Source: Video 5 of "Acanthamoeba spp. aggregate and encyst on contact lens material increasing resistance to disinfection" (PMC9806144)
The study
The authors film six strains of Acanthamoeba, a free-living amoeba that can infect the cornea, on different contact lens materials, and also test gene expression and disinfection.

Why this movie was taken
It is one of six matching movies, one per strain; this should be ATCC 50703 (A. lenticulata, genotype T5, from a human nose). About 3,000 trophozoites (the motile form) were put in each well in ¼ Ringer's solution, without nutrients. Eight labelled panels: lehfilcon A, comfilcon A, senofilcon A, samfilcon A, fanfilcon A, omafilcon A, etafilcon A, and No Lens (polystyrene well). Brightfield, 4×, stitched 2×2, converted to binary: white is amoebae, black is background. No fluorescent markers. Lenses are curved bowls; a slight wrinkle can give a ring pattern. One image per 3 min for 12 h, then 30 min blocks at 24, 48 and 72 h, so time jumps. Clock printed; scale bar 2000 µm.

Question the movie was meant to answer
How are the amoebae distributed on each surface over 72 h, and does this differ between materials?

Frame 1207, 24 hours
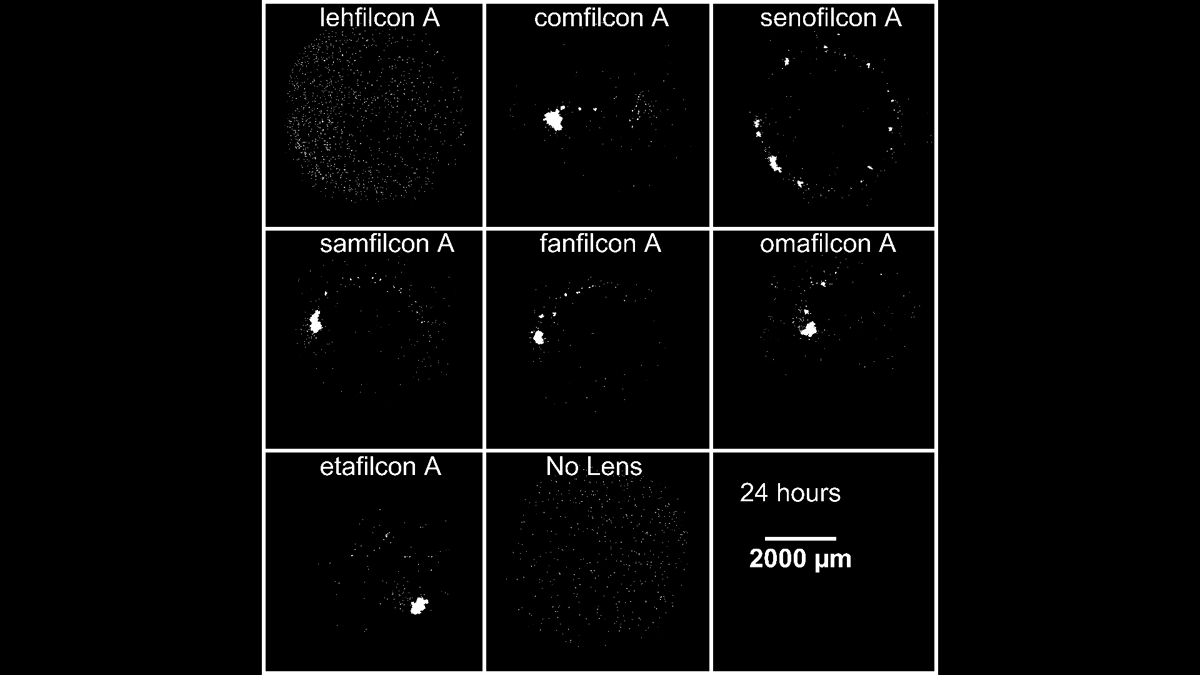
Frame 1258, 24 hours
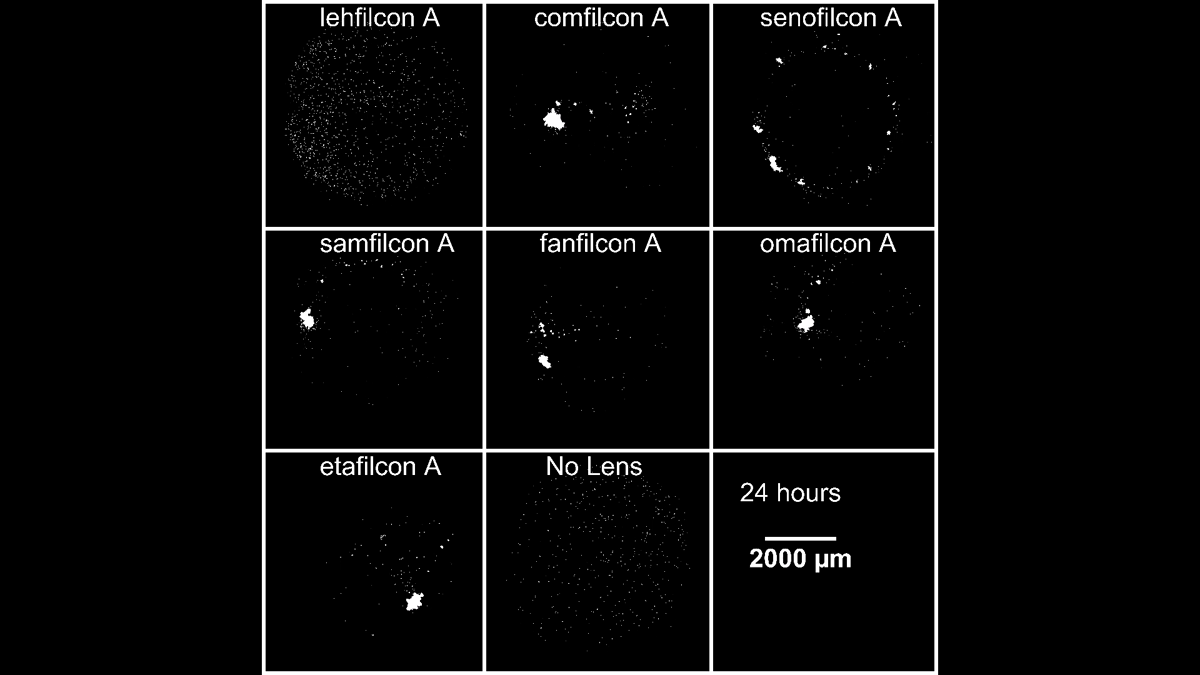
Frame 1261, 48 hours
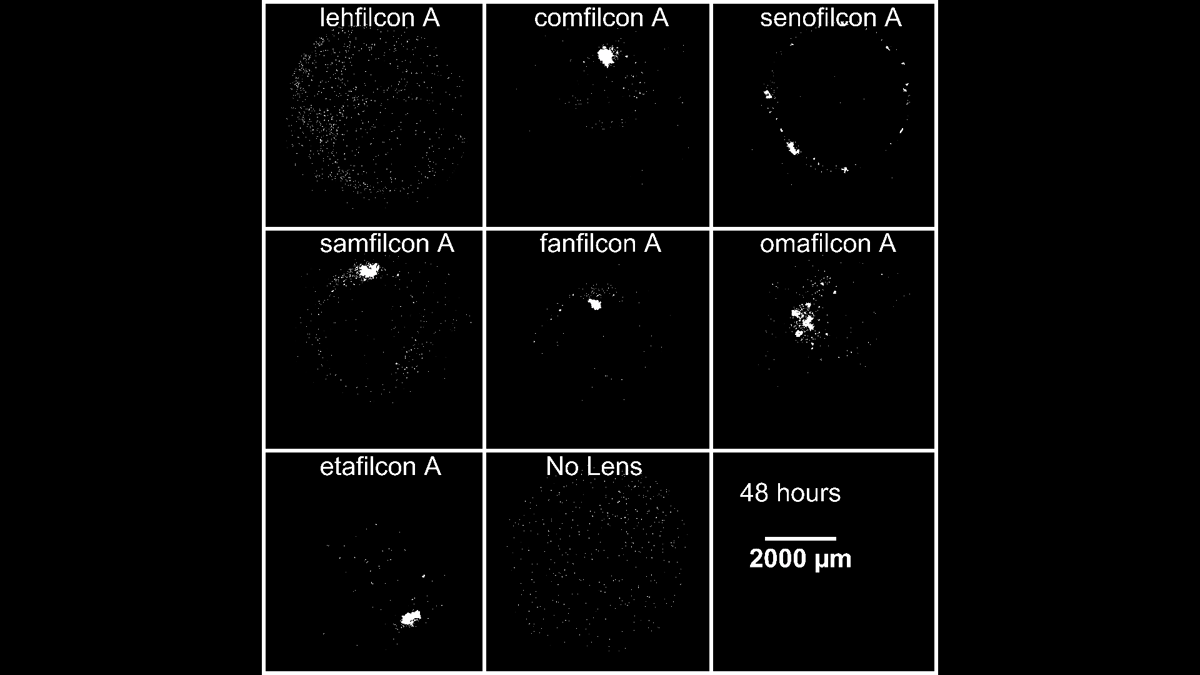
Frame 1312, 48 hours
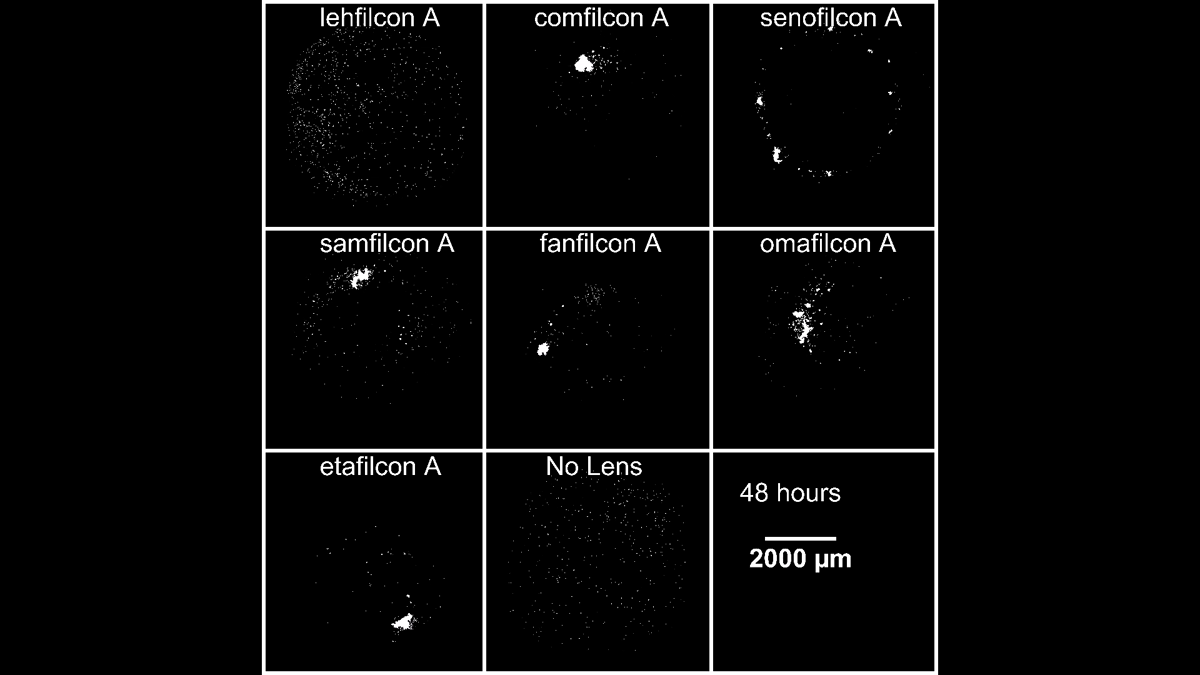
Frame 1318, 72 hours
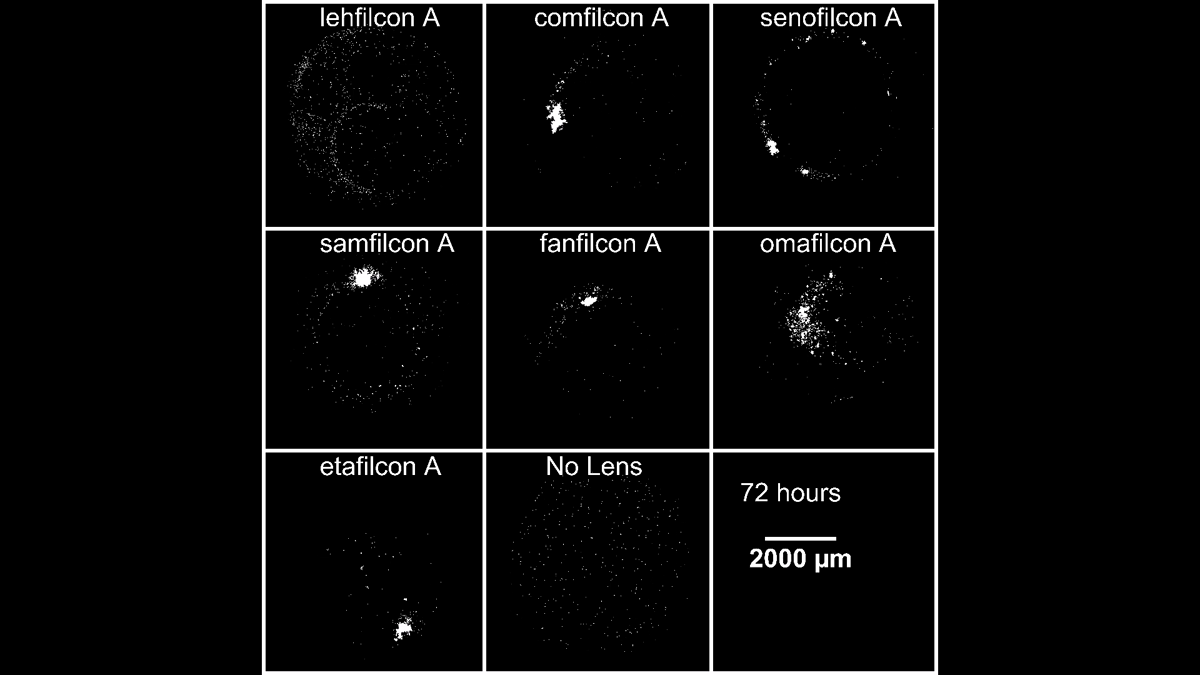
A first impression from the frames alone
Late, progressive break-up of the omafilcon A aggregate while most other masses persist. Seen: one compact mass at 24 h becomes several clumps amid loose cells at 48 h and a broad cloud with a small core at 72 h. It does not regather during the 72 h block. Inference: attachment is reversible and may be released after about a day or more of starvation, in a surface-dependent way. That would matter biologically as a dispersal phase following aggregation. Disturbance during unfilmed handling is the main alternative, although neighbouring masses on the same plate stayed more compact.

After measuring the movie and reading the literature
Amoeba clump loosens between filming days on omafilcon
In one filmed well, a compact clump of Acanthamoeba on an omafilcon A lens had become a loose cloud by day three, but the loosening itself was never filmed, its cause cannot be told, and the paper prints the same 72 h picture under a different strain name and describes clumps coming apart in other strains.

What cannot be shown comes first: the break-up was not filmed, there is one well, and no stain says whether the cells are live, encysted or dead. The cause is therefore open.

What is seen is sound. Starved amoebae on the omafilcon A lens form a compact pile by 12 h. It is still compact at 24 h, in pieces at 48 h and a cloud around a small core at 72 h. The share of white within about 330 µm of the core falls 0.78, 0.74, 0.53, 0.34 while components rise 24 to 99. The core's share falls at 3 of 3 thresholds; the cloud's outer radius and area gain do not hold equally, and at the lowest threshold the radius does not grow. On this plate 5 of 5 other masses kept more of their share.

Within filming the trend is not dispersal: at 48 h pieces partly rejoin, and at 72 h the cloud holds or slightly coarsens. All net loosening falls in two gaps of about 23.5 h.

Handling is a real rival. Comfilcon, samfilcon and fanfilcon masses sit over 2 mm from where they were before the 24-48 h gap, and fanfilcon slides back about 2 mm in each of two later blocks. Yet these stayed more compact, while the omafilcon core had shifted only about 52 µm when it was found broken. That leans towards loosening of the pile itself, but does not settle it.

Nor is it an omafilcon property: 0 of 2 testable omafilcon wells in other movies repeat it. Across six movies 3 of 22 masses fall below 0.6 of their 12 h core share, on three different lenses: senofilcon in Video 3, this one, and fanfilcon in Video 6. Late loosening is thus an occasional event in this data set. 'Reversible attachment released by starvation in a surface-dependent way' goes beyond it.

The paper largely has it. Figure 5C prints this well with the cloud. The text reports late deaggregation for ATCC 50703, omafilcon dispersal by 24 h for ATCC 30461, and de-aggregation after transfer. What remains is the 24-48-72 h sequence of one well.

A by-product deserves a check by the authors: this movie is listed as ATCC 50703 but matches Figure 5C, labelled PRA-115, and Video 6 matches Figure 5B, labelled 50703, by eye. The text's count trends fit a swap of the two videos. The 50703 deaggregation sentence then belongs to Video 6. The nearest other paper opened finds PRA-115's genotype encysting most at 48-72 h of starvation, which makes active dispersal less expected.

Verdict: observation confirmed in one well, mechanism undecided, low interest.

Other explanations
1. Handling or liquid movement alone (about 0.30). For: whole masses shift by 1.7-2.3 mm across gaps, and fanfilcon slides back about 1.9-2.0 mm within each of the 48 h and 72 h blocks; already broken at the first 48 h image; partial rejoining. Against: the displaced masses stayed more compact, and the broken one moved least across the 24-48 h gap (52 µm).
2. Purely active, starvation-triggered dispersal phase (about 0.10). For: timing. Against: no net dispersal in 0.5 h blocks; no fed control or stain; the later study's T11 strain encysts increasingly at 48-72 h.
3. Local focus, tilt or threshold (about 0.05 as sole cause). For: local rise in particle intensity, threshold-dependent area and radius. Against: core share falls at 3 of 3 thresholds; control particle size constant.
4. Dead cells scattered passively: untestable in binary images. Peaks persist more here (0.56 at lag 1, 0.26 at lag 6, chance 0.10-0.11) than on lehfilcon (0.41 and 0.20, chance 0.06-0.07), which leans towards less motile cells or clumps and against an energetic dispersal.
5. Proliferation: unlikely without food; lehfilcon small-particle counts fall 799 to 444.

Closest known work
PMC9806144 (source, opened): same well pictured in Figure 5C; deaggregation reported for 50703, omafilcon dispersal by 24 h for 30461, and after transfer. Left as new: only the 24-48-72 h sequence in this one well, described but unexplained.
PMC12626805 (opened by keyword passages): same strains on plates; T11 (PRA-115) encysts most, more at 48 and 72 h than 24 h when starved; T5 (50703) is fastest and among the least encysted. No aggregate break-up in the passages returned.
PMC10654071 (Myxococcus) and PMC2677461 (Pseudomonas), not opened: aggregate dispersal in bacteria, an analogy only.

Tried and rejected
Rejected: plate-wide focus or threshold change as sole cause; an omafilcon-wide rule (0 of 2); my own first statement that this was the strongest loosening, since with a 12 h baseline Video 3 senofilcon exceeds it; my own first statement that all measures agree at all thresholds, since the 75% radius fails at threshold 40. Discarded: a check and 19 cross-movie numbers (grid lines and labels inside panels). Ring-shaped distributions (senofilcon, Video 1) suit the 12-px measure poorly. Peak persistence could not separate dead, encysted and motile cells. Searches found no other paper on Acanthamoeba aggregate break-up on lenses; limited to titles and abstracts in open PMC.

